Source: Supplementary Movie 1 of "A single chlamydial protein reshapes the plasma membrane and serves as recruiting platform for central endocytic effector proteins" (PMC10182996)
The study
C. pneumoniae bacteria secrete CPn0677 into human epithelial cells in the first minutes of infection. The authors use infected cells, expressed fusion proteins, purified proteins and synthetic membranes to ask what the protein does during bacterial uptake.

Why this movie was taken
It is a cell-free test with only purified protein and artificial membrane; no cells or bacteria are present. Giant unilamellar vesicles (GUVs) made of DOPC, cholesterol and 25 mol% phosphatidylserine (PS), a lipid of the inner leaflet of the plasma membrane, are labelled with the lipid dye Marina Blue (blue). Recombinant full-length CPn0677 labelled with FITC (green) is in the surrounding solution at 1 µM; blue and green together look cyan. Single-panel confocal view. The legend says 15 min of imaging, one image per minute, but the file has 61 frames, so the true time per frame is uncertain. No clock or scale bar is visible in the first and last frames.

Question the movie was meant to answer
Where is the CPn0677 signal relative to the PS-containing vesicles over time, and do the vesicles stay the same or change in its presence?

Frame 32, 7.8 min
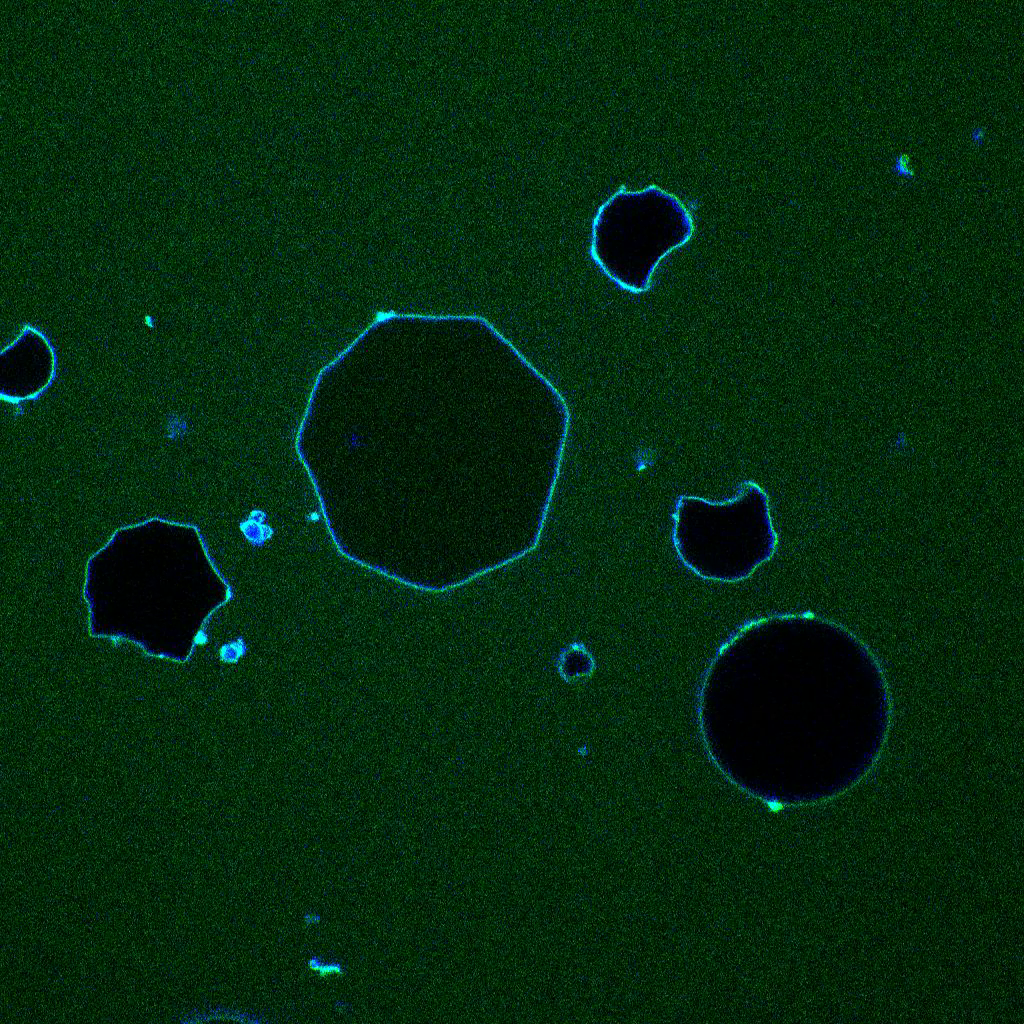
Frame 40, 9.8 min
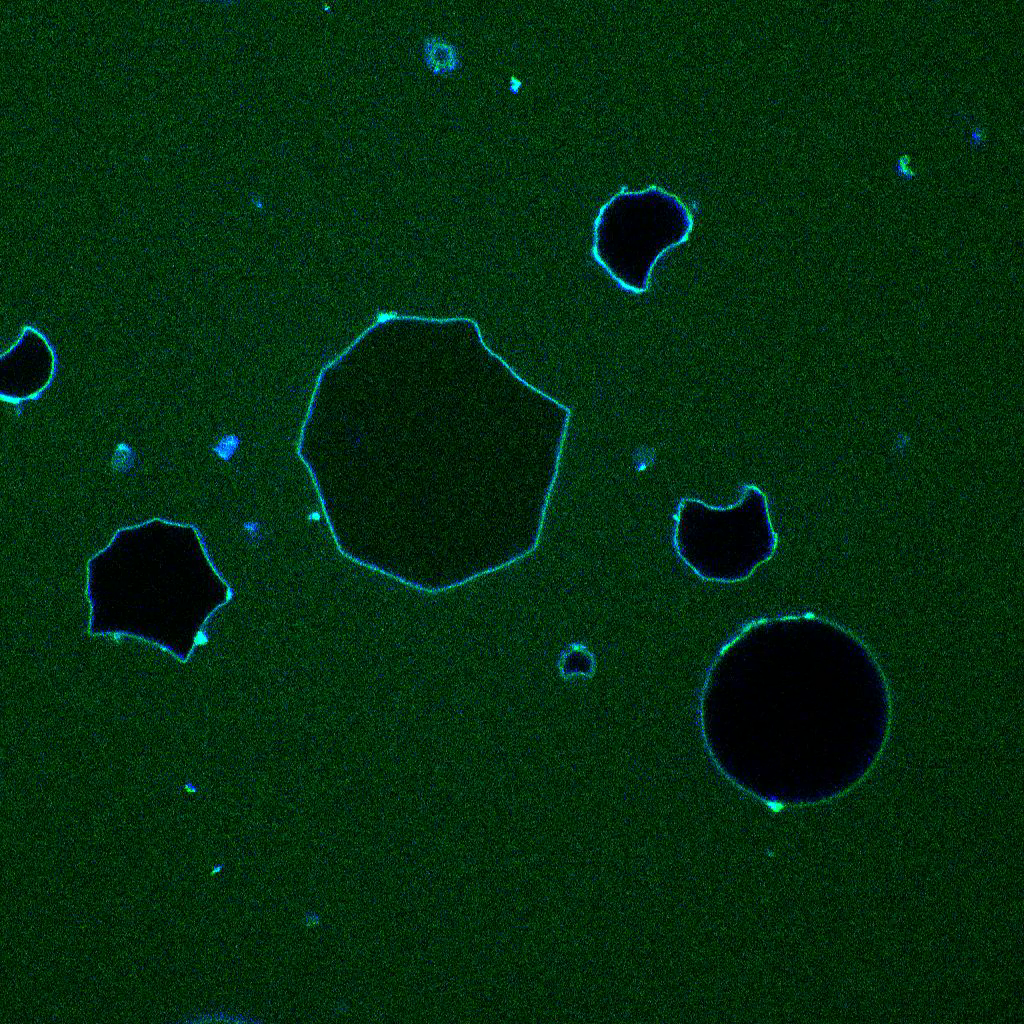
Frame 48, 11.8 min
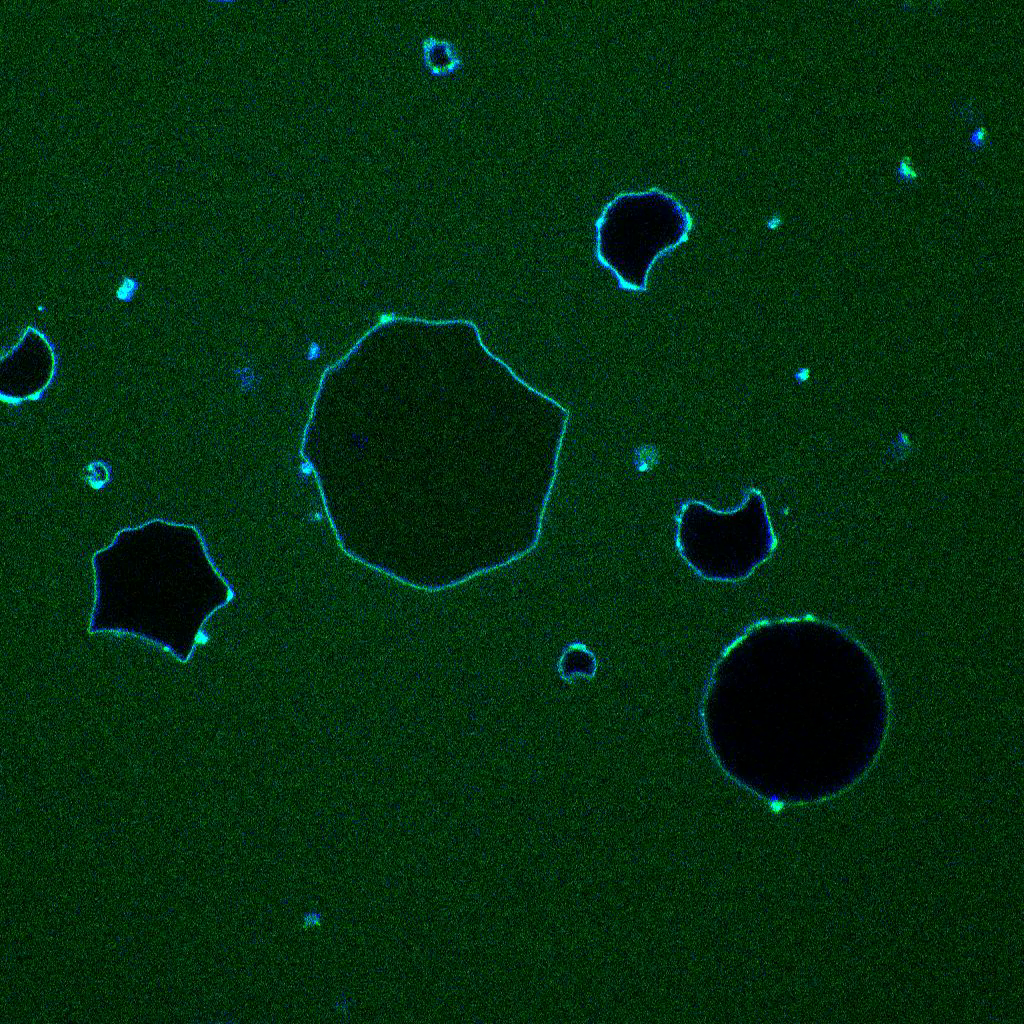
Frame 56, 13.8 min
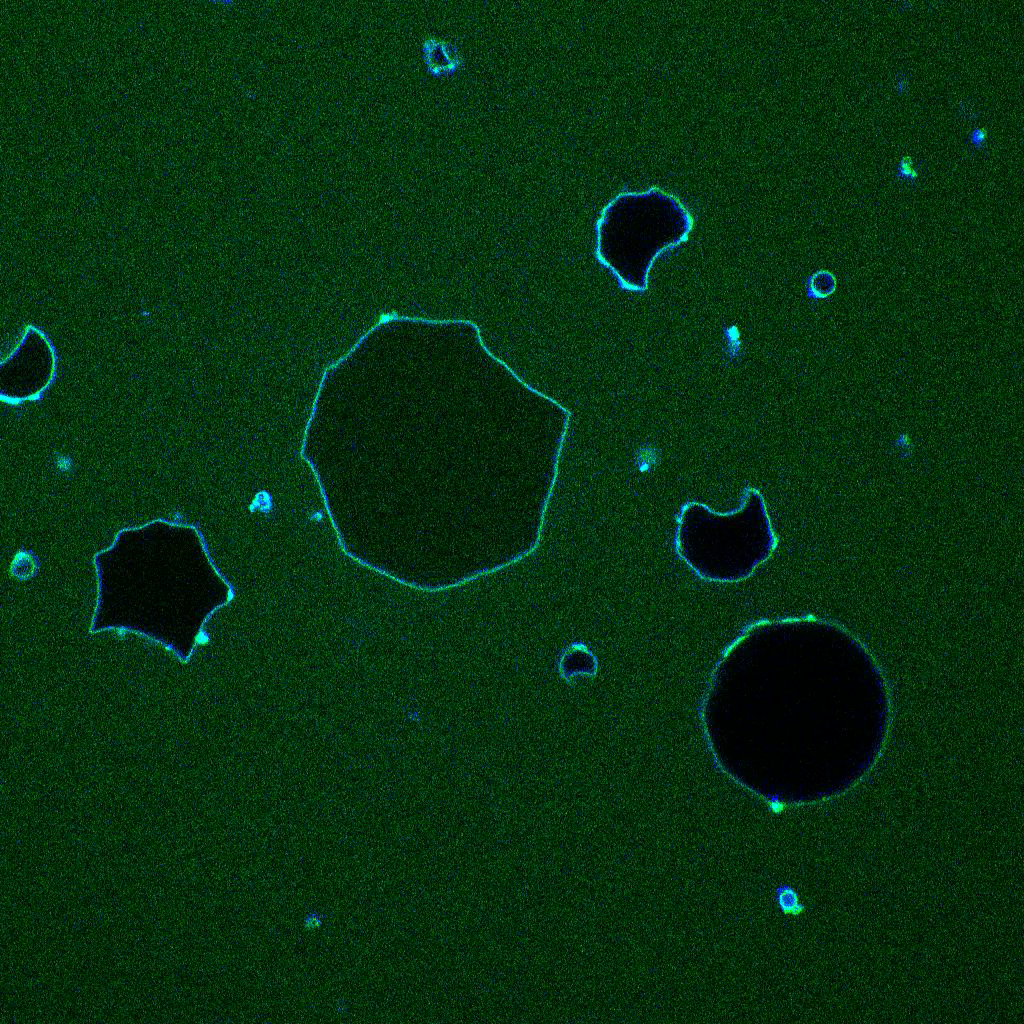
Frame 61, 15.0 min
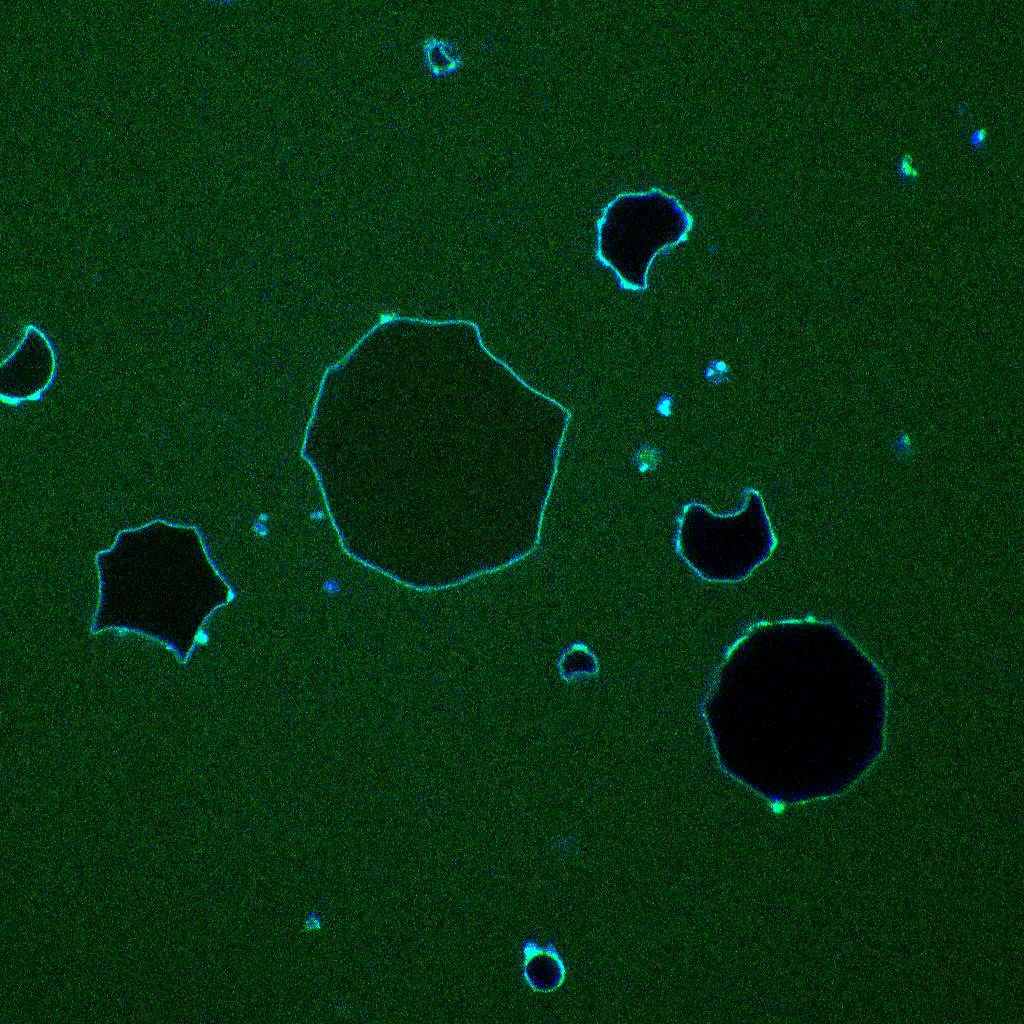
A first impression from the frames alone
Bilayers of a normally fluid lipid mix hold flat faces and sharp corners, as a thin solid shell would. Frames: both GUVs stay smooth and round while shrinking a few percent, then turn into polygons with straight sides and sharp corners that persist for minutes without visible undulation. The largest later caves in at one face. Established knowledge: DOPC/cholesterol/PS bilayers are fluid, and slack fluid vesicles should fluctuate or take smooth shapes, whereas deflating elastic shells and gel-phase vesicles facet. Inference: bound CPn0677 may form a cross-linked, solid-like layer with in-plane stiffness. That would be a mechanical activity beyond simple PS binding. A companion movie without CPn0677 but with actin proteins also shows scallops, so specificity is open.

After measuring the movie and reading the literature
Protein-coated vesicles shrink, then dent or become polygons
In one movie all six lipid vesicles that could be followed, already coated with a chlamydial protein, lost their round outline and three of them became lasting polygons or stars; the paper already reports these angular shapes, and whether the protein coat is a stiff skin was not tested.

No test of coat stiffness or fluidity, and no matched protein-free deflation, can be run on these files. The mechanism is therefore inference; the shapes are seen.

In Movie 1, 6 of 6 vesicles that could be followed lose their round outline. Three become polygons or stars; three mainly form one large dent. The largest stays nearly round for six minutes, then facets over frames 26-32; its circularity falls from 0.999 to 0.926 and its outline at frame 36 still matches frame 61 (correlation 0.97). The left vesicle changes earlier and more strongly, losing a quarter of its section at almost constant perimeter. The lower-right one is the weakest case: visible by eye and by contour tracking, but not by a second measure.

Protein is on the largest vesicle from the first frame, and its section shrinks 5% before faces are clear. That order suits a coat that forms first and buckles when volume is lost. Corners show no visible loss of protein, and vesicles with dark lumens also deform, so leakage is not needed.

The other movies limit the claim. Movie 3 repeats the star shape in 2 of 5 single vesicles, both of which lost area. Movie 2 gives 0 of 9, all keeping or gaining area. Movie 4 gives 0 of 8 even though five lost more than 10% of their section, perhaps partly through a focus step. All three probably contain CPn0677: Movie 3's legend omits it but the text cites that movie for CPn0677-added samples. Binding is thus not sufficient, and shrinkage may not be either. Evaporation fits the 40% background rise in Movie 1 but not Movie 2's growth or Movie 3's flat background, so the cause of volume loss is unknown.

The paper already states that the protein stably makes vesicles angular, shows this vesicle in Fig. 1f, and proposes flat oligomers with bending between them. The closest outside case is influenza M1, whose multimeric shell survives detergent and imposes a corrugated shape on similar membranes, while annexin V does not. Septins make similar spikes without changed bending stiffness, and polylysine deforms charged vesicles too.

So the observation is confirmed and published. What remains is an order of events in one vesicle and a plausible, untested solid-coat reading. Bleaching recovery, re-inflation and matched deflation with no protein or annexin V would decide it.

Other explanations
1. Authors' reading, flat oligomer arrays bending at gaps and pulling inward, about 25%. For: dimers by SEC, sharp corners. Against: coat present about 6 min before corners in the largest vesicle; no visible coat gap, though nanometre gaps are invisible. It could also stiffen the coat, so it overlaps with the best reading.
2. Electrostatic lipid condensation or spontaneous curvature of a still-fluid bilayer, about 15%. For: M1 and polylysine deform charged GUVs non-specifically; smooth dents in 3 of 6 vesicles. Against: persistent corners in the largest and left.
3. Deflation without protein stiffness, including pinning or multilamellarity, about 13%. For: no matched protein-free deflation control; blue of the largest falls 189 -> 105, which may be bleaching, lipid loss or a lost lamella. Against: static corners (established knowledge that slack fluid bilayers round off).
4. Imaging artefact, about 2%. Against: staggered onset, persistence, 3D views in Fig. 1f.

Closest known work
PMC10182996 (source; opened): same vesicles and angular shapes, oligomer explanation.
PMC6682550 (opened at passages): nearest outside paper. Influenza A M1 on DOPC/cholesterol/DOPS GUVs; multimer shell, detergent-stable, slower diffusion, volume loss and leakage noted, annexin V negative. Differs: other protein, 5-10 uM, irregular rather than polygonal shapes.
PMC9864314 (opened at passages): M1 and polylysine deform charged GUVs non-specifically.
PMC6345803 (opened at passages): septin spikes with concave gaps at constant volume, bending stiffness unchanged.
PMC11344771 (opened at passages): later SemD paper; no angular GUV shape in passages returned.
PMC4346611 (opened at passages): clathrin on GUVs; no faceting found.
PMC5824810 (search result only): DNA origami sculpting.
Left as new: only the measured order (coat, shrinkage, corners) in the largest vesicle and the untested mechanical reading.

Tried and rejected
Coat gap at corners: not seen. Label entry as a requirement: rejected. New protein binding as trigger: not supported. Evaporation as the established cause: dropped. Movie 3 as CPn0677-free control: unreliable. Automatic shape numbers for the right and top vesicles gave circularity 0.63 for a round outline, so they were discarded, and the script then failed on the small one; these three rest on eye inspection. A check used wrong start positions for them. Searches on gel-phase and lattice buckling found no closer paper.

